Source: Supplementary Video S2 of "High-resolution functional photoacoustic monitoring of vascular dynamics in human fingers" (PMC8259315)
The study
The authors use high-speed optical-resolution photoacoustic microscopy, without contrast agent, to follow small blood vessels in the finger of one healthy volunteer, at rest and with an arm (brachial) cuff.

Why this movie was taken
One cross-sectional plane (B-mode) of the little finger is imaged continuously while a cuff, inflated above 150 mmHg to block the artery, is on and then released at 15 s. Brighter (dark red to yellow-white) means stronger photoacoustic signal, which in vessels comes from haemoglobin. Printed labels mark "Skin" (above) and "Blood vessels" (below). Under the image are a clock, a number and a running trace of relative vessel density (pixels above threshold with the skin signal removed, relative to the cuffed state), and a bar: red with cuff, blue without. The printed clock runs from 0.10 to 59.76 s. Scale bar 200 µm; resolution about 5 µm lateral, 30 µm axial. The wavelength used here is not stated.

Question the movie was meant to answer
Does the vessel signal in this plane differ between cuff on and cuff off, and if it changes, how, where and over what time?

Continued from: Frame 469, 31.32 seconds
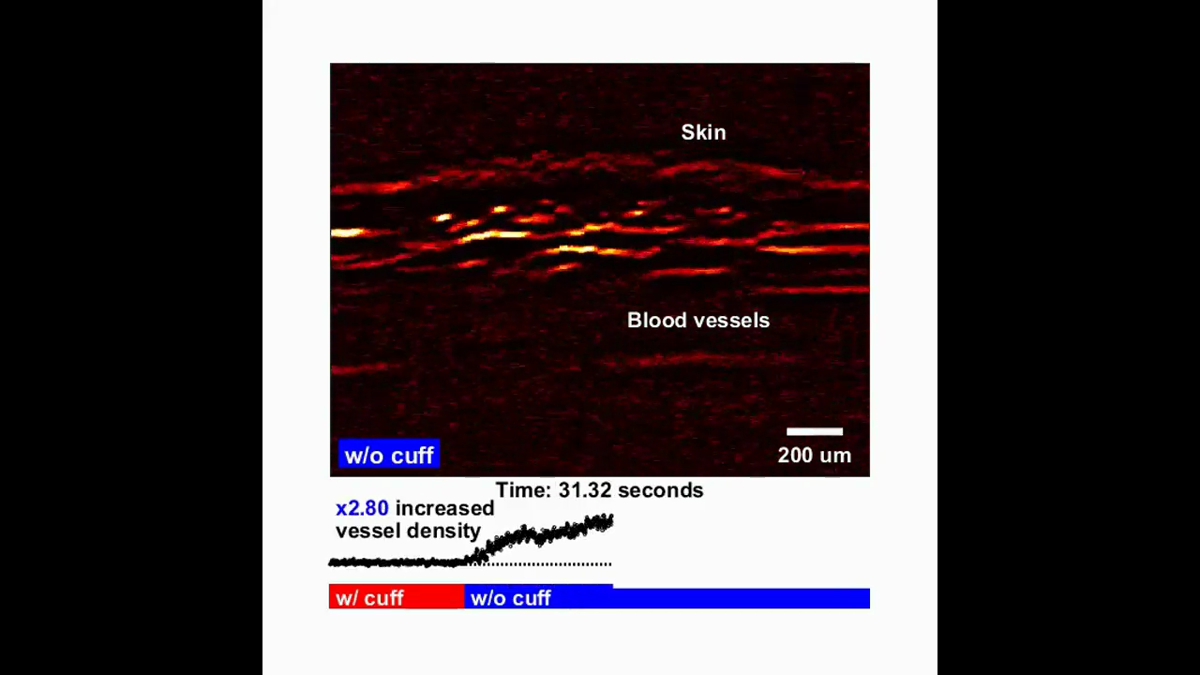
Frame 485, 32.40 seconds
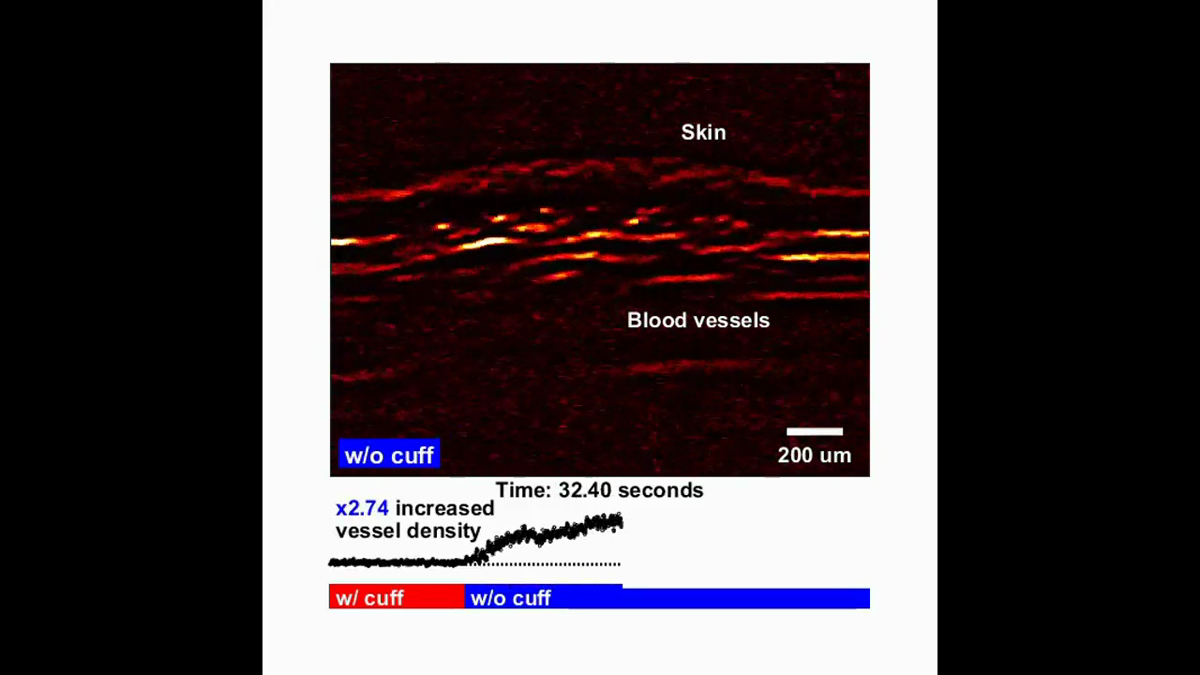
The finger's small vessels stay engorged about 17 s after release, on a plateau rather than filling further. Sampled density reads x2.80, x2.66, x2.95, x2.96 and x2.74, a spread no larger than the recent flicker. Inflow and venous drainage are probably close to balance, though density cannot show how fast blood is passing through.

The epidermis, most vessel segments and the faint deep arc sink by a further 20-35 µm or so, so tissue movement continues. On the formerly weak side, haemoglobin signal strengthens at the outer end of the upper plexus segment from 31.60 s and stays strong, while the segment below regains signal outward. Both gaining together weakens my earlier idea that blood was passing from one to the other. The brightest central plexus segment dims over the same second. Local changes in filling are possible, but this opposite behaviour of neighbouring regions, during movement and without a lasting density change, fits a shifted cut or focus better.

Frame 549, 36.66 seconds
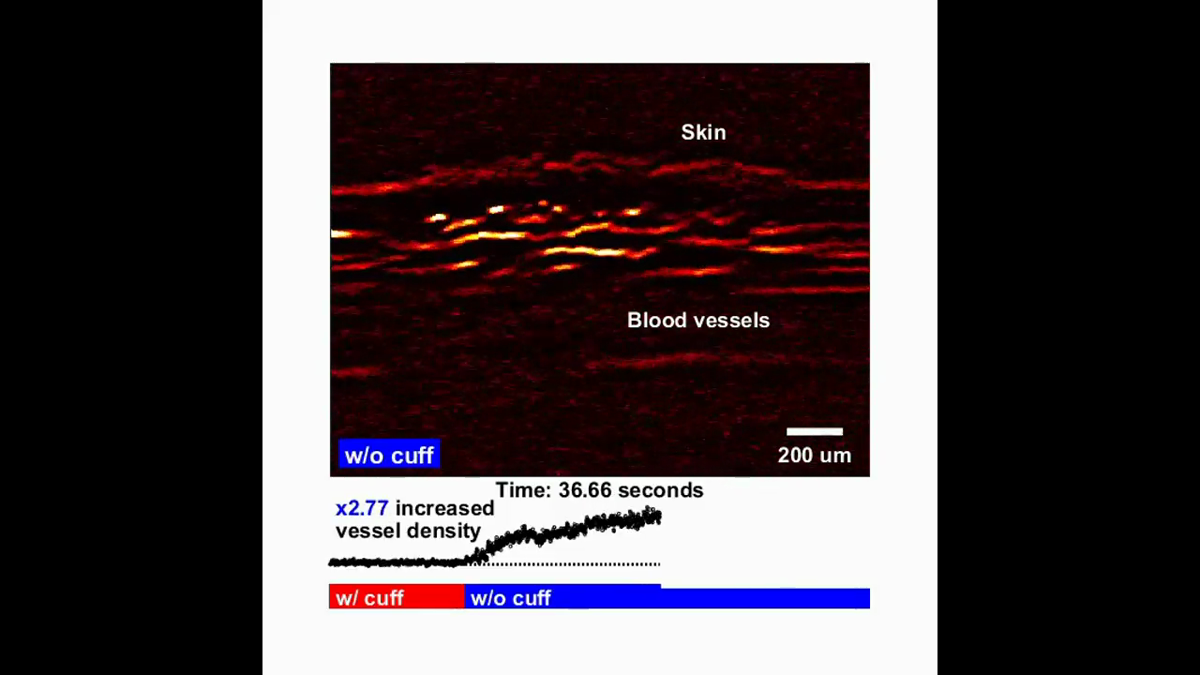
The finger's small vessels remain filled about 22 s after release, with inflow and drainage probably near balance. Nearly matching tissue poses show little net filling: density is x2.74 at 32.40 s and x2.75 at 34.54 s, then x2.81 at 35.34 s and x2.77 at 36.66 s. The running trace creeps up only slightly, and the x3.15 at 35.86 s does not last. Meanwhile arterial inflow continues: the tissue still lifts about 15 µm with each beat, some 75 times a minute.

Between 34.54 and 35.34 s, haemoglobin signal strengthens in the papillary spots and in two central plexus segments, and a short deeper segment on the strong side becomes clear. The outer weak-side segments dim. Blood could be shifting locally, but the epidermal contour changes at the same time, so a new cut or focus is likelier.

From 33.20 to 33.74 s the pose barely changes, yet density rises from x2.57 to x2.81. Both moments fall late in a heartbeat, just before the next lift, so arterial pulsation is an unlikely cause; the epidermis also brightens slightly, so a general signal change may contribute.

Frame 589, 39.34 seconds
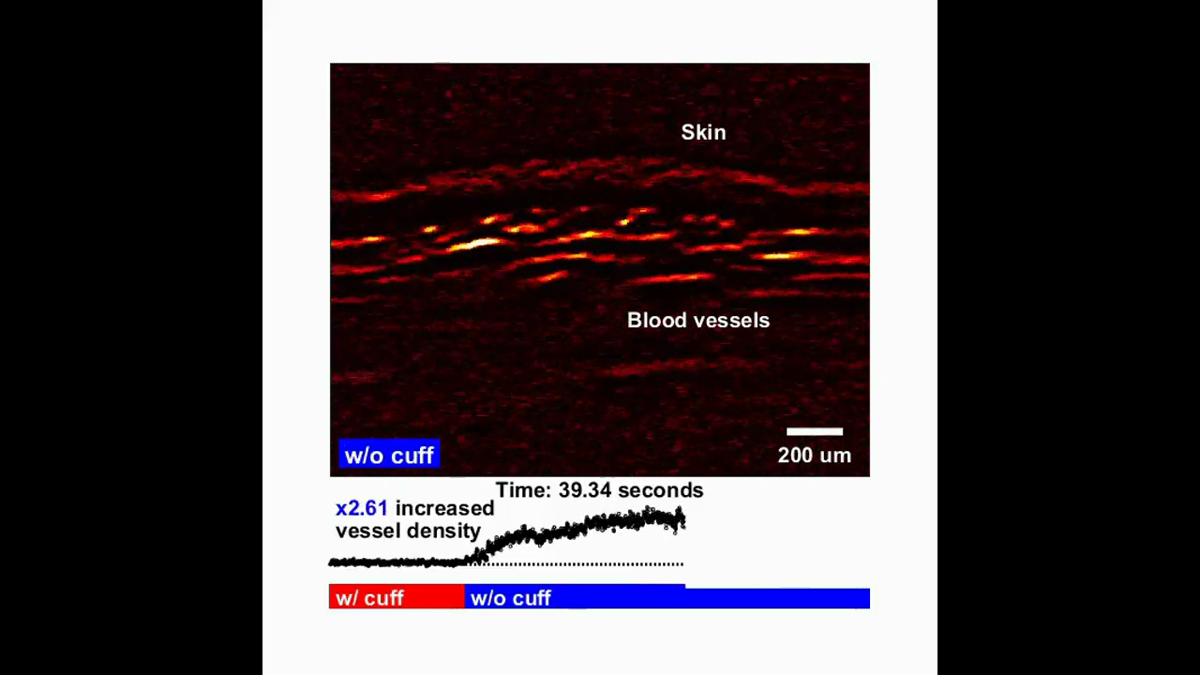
The finger's small vessels remain filled about 24 s after release, but a change of tissue pose now hides any small change in filling. Until 38.54 s the same papillary spots and plexus segments can be followed, rising and sinking together with the heartbeat, and density ranges from x2.73 to x3.27. It then reaches x3.51 at 38.80 s and falls to x2.61 at 39.34 s.

That fall probably isn't vessels draining. At 38.80 s the strong-side plexus segment takes a new slope and extra papillary spots appear toward the weak side. By 39.34 s the epidermis has a smoother arch, and skin, vessels and the faint deep arc have sunk by roughly 30 µm. Much of that sinking is the ordinary settling between two beats, which now lift the tissue by nearly 20 µm, slightly more than before. Haemoglobin signal fades in the central segments, yet stays strong in outer weak-side ones that had brightened by 38.80 s, so a new cut or focus is likelier.

The rise from x2.73 to x3.27 between 38.00 and 38.54 s comes with little rearrangement and ends just after a beat, so arterial pulsation could contribute, but so could faint pixels crossing the threshold.

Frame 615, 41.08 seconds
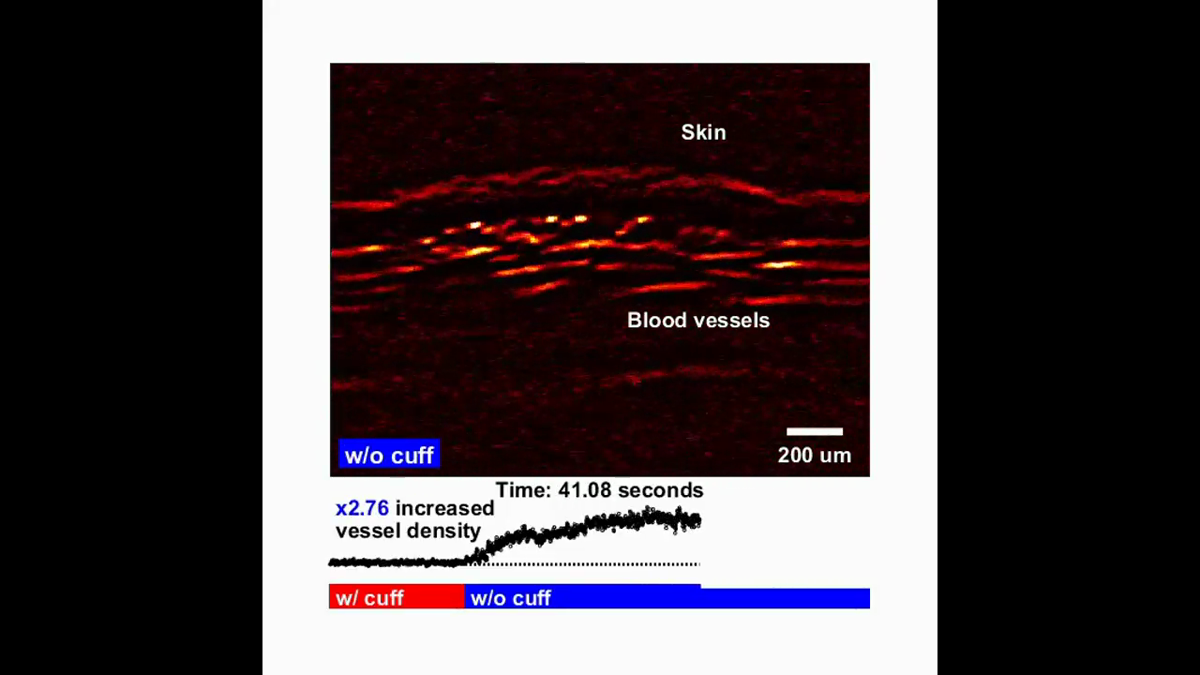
The finger's small vessels stay filled about 26 s after release, with no net filling or emptying. Sampled density recovers from x2.61 to x2.90 within 0.26 s, then stays between x2.75 and x2.90. This quick recovery in a similar vessel pattern supports the view that the preceding fall was not lasting drainage.

Haemoglobin signal now strengthens in three or four papillary spots beneath the central epidermis. They begin to brighten by 39.86 s, are strong by 40.14 s and remain so at 41.08 s. Meanwhile, the brightest strong-side plexus segment dims and shortens, and the upper outer weak-side segment dims while the deepest one there brightens. Red cells could be entering some capillary loops more freely, but skin and vessels also sink by roughly 30 µm, interrupted by heartbeat lifts of about 20 µm at 39.4 and 40.2 s. The vessels moreover return to an arrangement much like that at about 33 s, so a change of cut is the likelier cause. Because loops are only about 10 µm wide, a slight sideways shift could bring them into the plane. A focus change with depth alone fits poorly, since shallow spots and the deepest segment brighten together.

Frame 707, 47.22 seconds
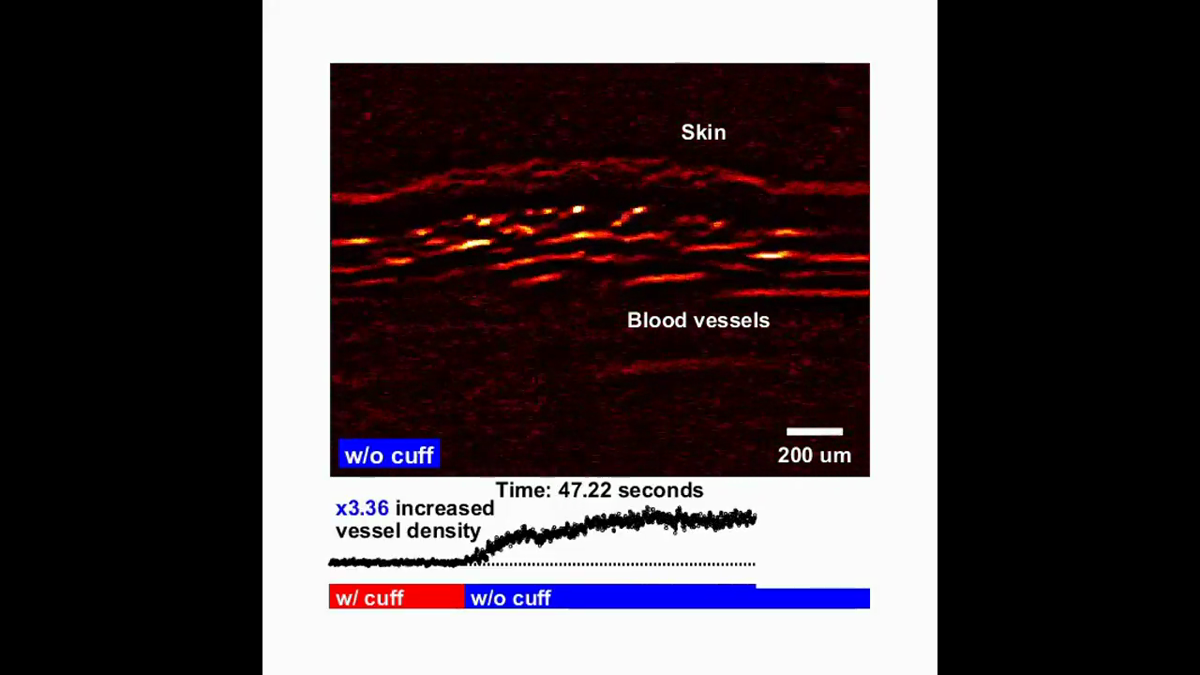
The finger's small vessels stay filled about 32 s after release while the pulse in the finger grows. Skin and vessels now lift by about 27 µm with each beat, roughly 70 times a minute, against about 15 µm before 36 s. Larger swings could mean that the digital arteries are stretching more with each pressure wave as their tone falls, although a change in how the finger rests could also amplify them. The running trace is essentially flat, so inflow and drainage probably still balance. Sampled density reads x2.76, x2.75, x2.71, x2.88 twice, x2.92, then x3.36. The vessel pattern at 47.22 s closely matches that at 44.14 s, so the final jump is better read as flicker than as new filling.

One local change lasts. The deepest weak-side plexus vessel begins to show a longer haemoglobin signal by 42.00 s, extending outward, and stays long and clear from 43.08 s. It is longer at 46.28 s than at 41.08 s, both just before a beat and in a similar pose, so the heartbeat movement alone does not explain it. A compliant venule could be slowly filling, but slow sideways drift could also bring more of a nearly parallel vessel into the plane.

The central papillary spots vary with pose, favouring movement over sustained loop filling.

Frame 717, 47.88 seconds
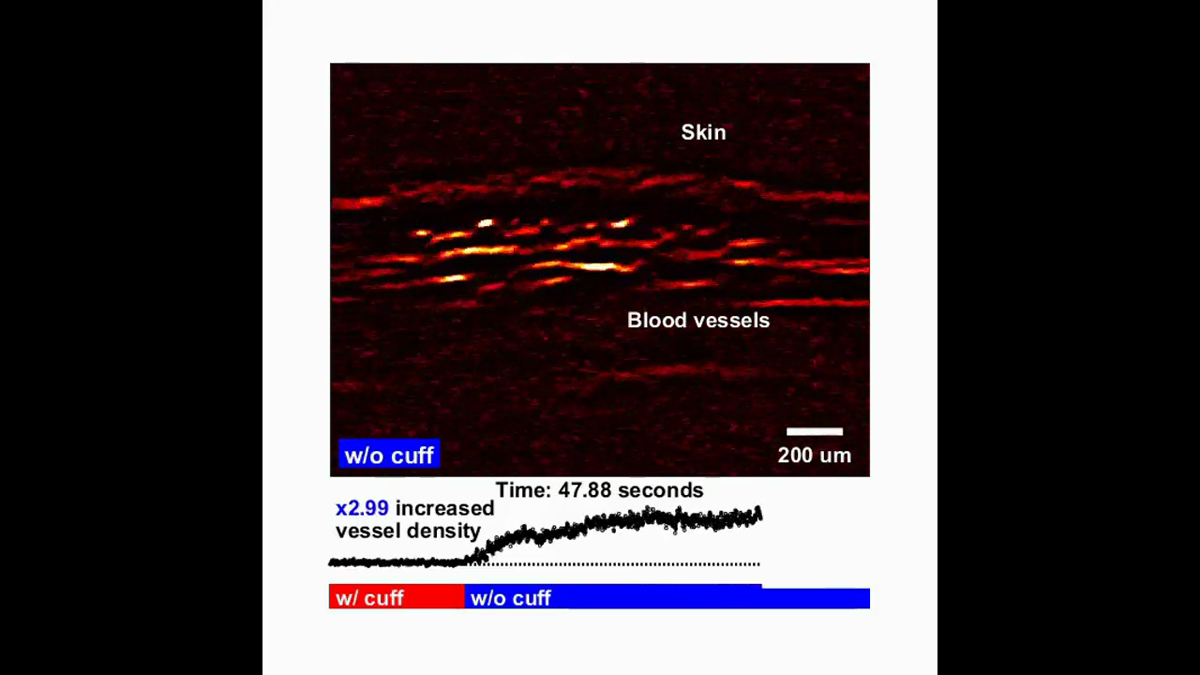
The finger's small vessels stay filled about 33 s after release, and the fall in density from x3.36 to x2.99 probably isn't drainage. Skin and vessels sink together by about 25-30 µm, mostly after 47.34 s; this is largely the slow settling between two heartbeats. Over the same half-second the plane also comes to cut the tissue differently, and the vessels return to an arrangement much like that seen at 35-38 s.

Haemoglobin signal strengthens in one central plexus segment about 300 µm below the epidermis, while the outer segments on both sides dim. Blood could be redistributing within the plexus, but opposite changes in under 0.7 s, recreating an earlier pattern, fit a new cut far better. The deepest weak-side vessel loses about 100 µm of its inner end, almost all of it in the last 0.14 s. That abrupt loss suggests its visible length depends partly on alignment, weakening the slow-venule-filling idea.

Density remains slightly above the recent x2.7-2.9, so the earlier jump was not just momentary flicker. The printed value repeats across changing images, so it may lag them and cannot be matched reliably to single beats.

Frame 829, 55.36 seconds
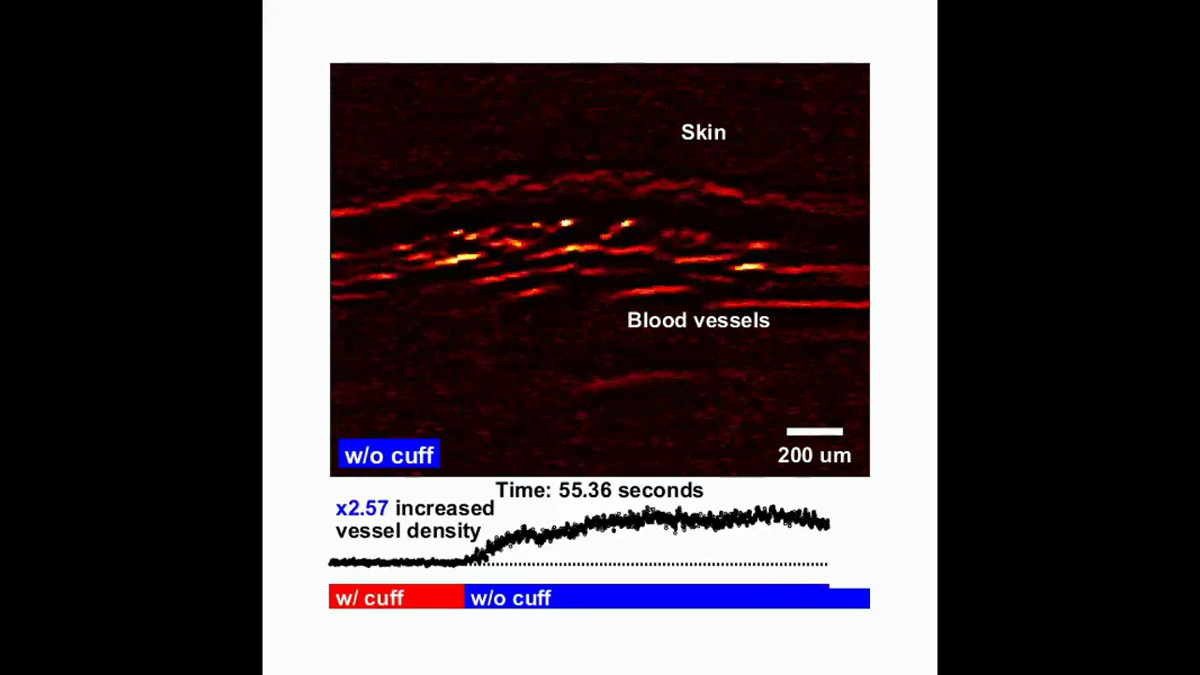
The finger's small vessels stay filled about 40 s after release, and the apparent decline probably reflects the plane changing its cut rather than blood leaving. Sampled density rises to x3.30, then falls through x3.18, x2.86, x2.84 and x2.64 to x2.57, and the running trace turns downward. Arterioles regaining tone as vasodilators wash out could do this, but the fall accompanies a return to the vessel arrangement of 41-47 s: the bright, flat central plexus pattern holds until about 53 s and has given way by 54 s. That earlier arrangement read mostly x2.7-2.9, so little of the decline remains to be explained.

The epidermal arch steepens as both its sides sink, and the faint deep arc tilts and shortens. Haemoglobin signal fades most in the bright central plexus segment, while a weak-side one brightens by 51.62 s and stays bright. The deepest weak-side vessel regains roughly 150 µm at its inner end, again suggesting alignment. The epidermis also dims slightly, so reduced light or focus could contribute.

The pulse argues against failing inflow: the tissue lifts by about 30 µm with each beat, at about 65 beats per minute, slightly more than before.

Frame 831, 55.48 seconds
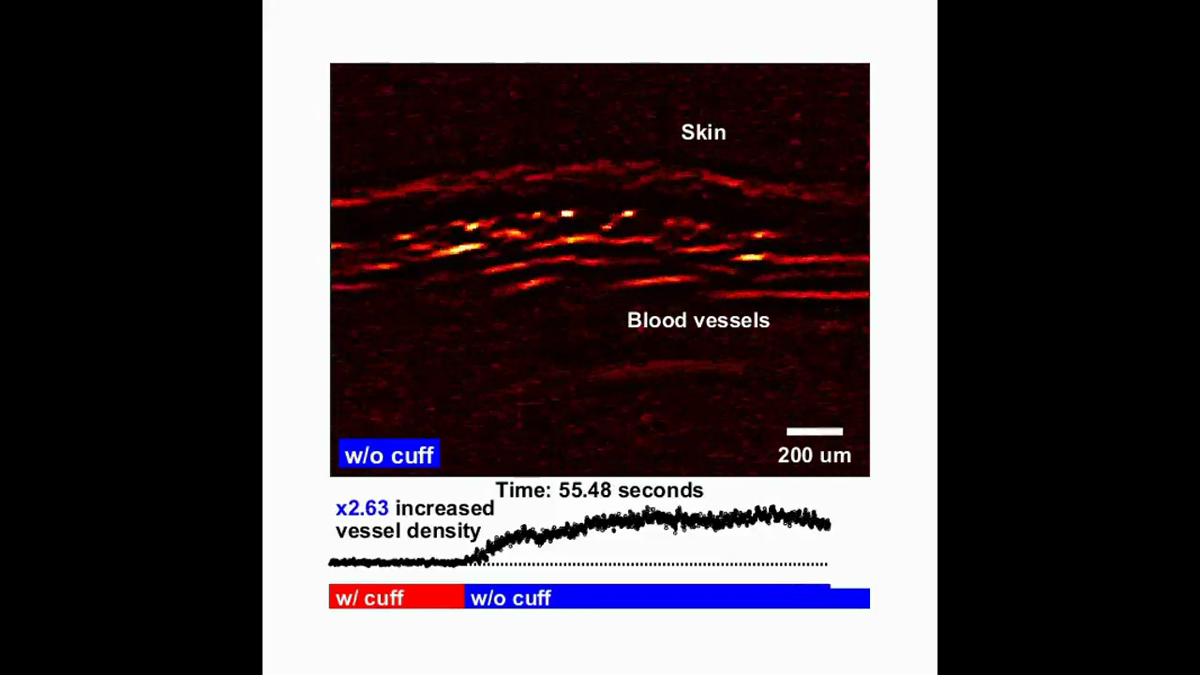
A heartbeat reaches the finger. The whole tissue lifts within 0.12 s: epidermis, papillary spots, plexus segments and the faint deep arc all rise by roughly 35 µm. The same abrupt lift followed by slow settling has recurred about every 0.9 s, so this is the systolic rise rather than breathing or tremor: as arterial pressure climbs, the digital arteries probably swell and push the skin and small vessels outward together. Because everything moves as one, the lift does not show these small vessels themselves widening.

The small vessels show no measurable filling or emptying in this step; the density change from x2.57 to x2.63 is within the flicker. The vessels keep nearly the same arrangement, including the bright papillary spots and the inner end of the deepest weak-side vessel. A lift along the depth axis, with little sideways shift, therefore seems to barely alter the cut. Density also remains low, so the recent decline isn't due just to tissue sinking out of focus; a slow sideways change of cut remains the likelier cause.

The deep arc now extends further toward the weak side, but its moving with the tissue does not separate vessel from an echo formed within the skin.

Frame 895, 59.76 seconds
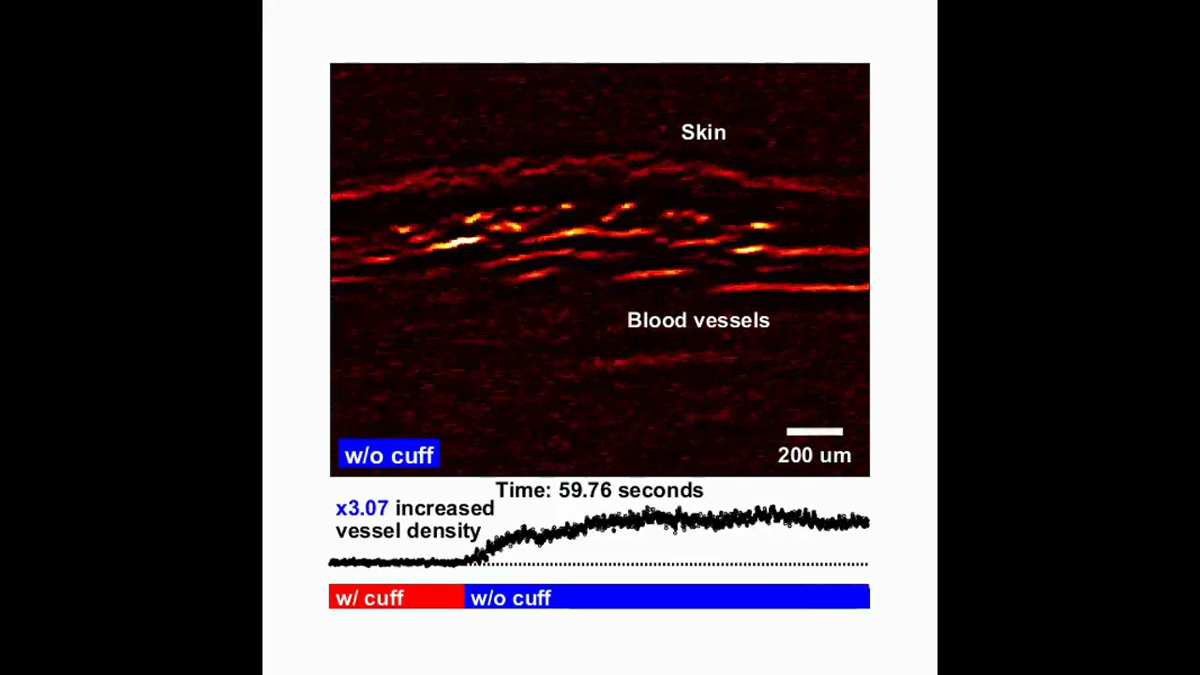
The finger's small vessels remain well filled and pulsing to the end, about 45 s after release. Sampled density reads x2.69, x2.85, x2.75, x2.84, x2.64 and x3.07, and the running trace levels off; the last value alone is within the flicker. The vessels largely keep the arrangement of 41-47 s, and density is about the same as then, so there is no sign of lasting drainage. Each beat still lifts the tissue by about 30 µm, roughly 67 times a minute, about twice the movement in the first 20 s after release. Arterial inflow thus continues while blood content stays constant.

The same plexus segments persist as the tissue slowly rises under these beats. Haemoglobin signal strengthens in one strong-side segment from 56.96 s and stays strong, while the brightest papillary spots dim. Local redistribution is possible, but movement or focus could also explain it.

The vessels hold nearly three times the cuffed density, built up over about 15-20 s, although the plane never returns to the vessels cut under the cuff, so the exact gain is uncertain. Without a pre-cuff baseline, the movie cannot tell reactive hyperaemia from a return to normal filling, which arterial inflow through ordinarily toned arterioles could also maintain.

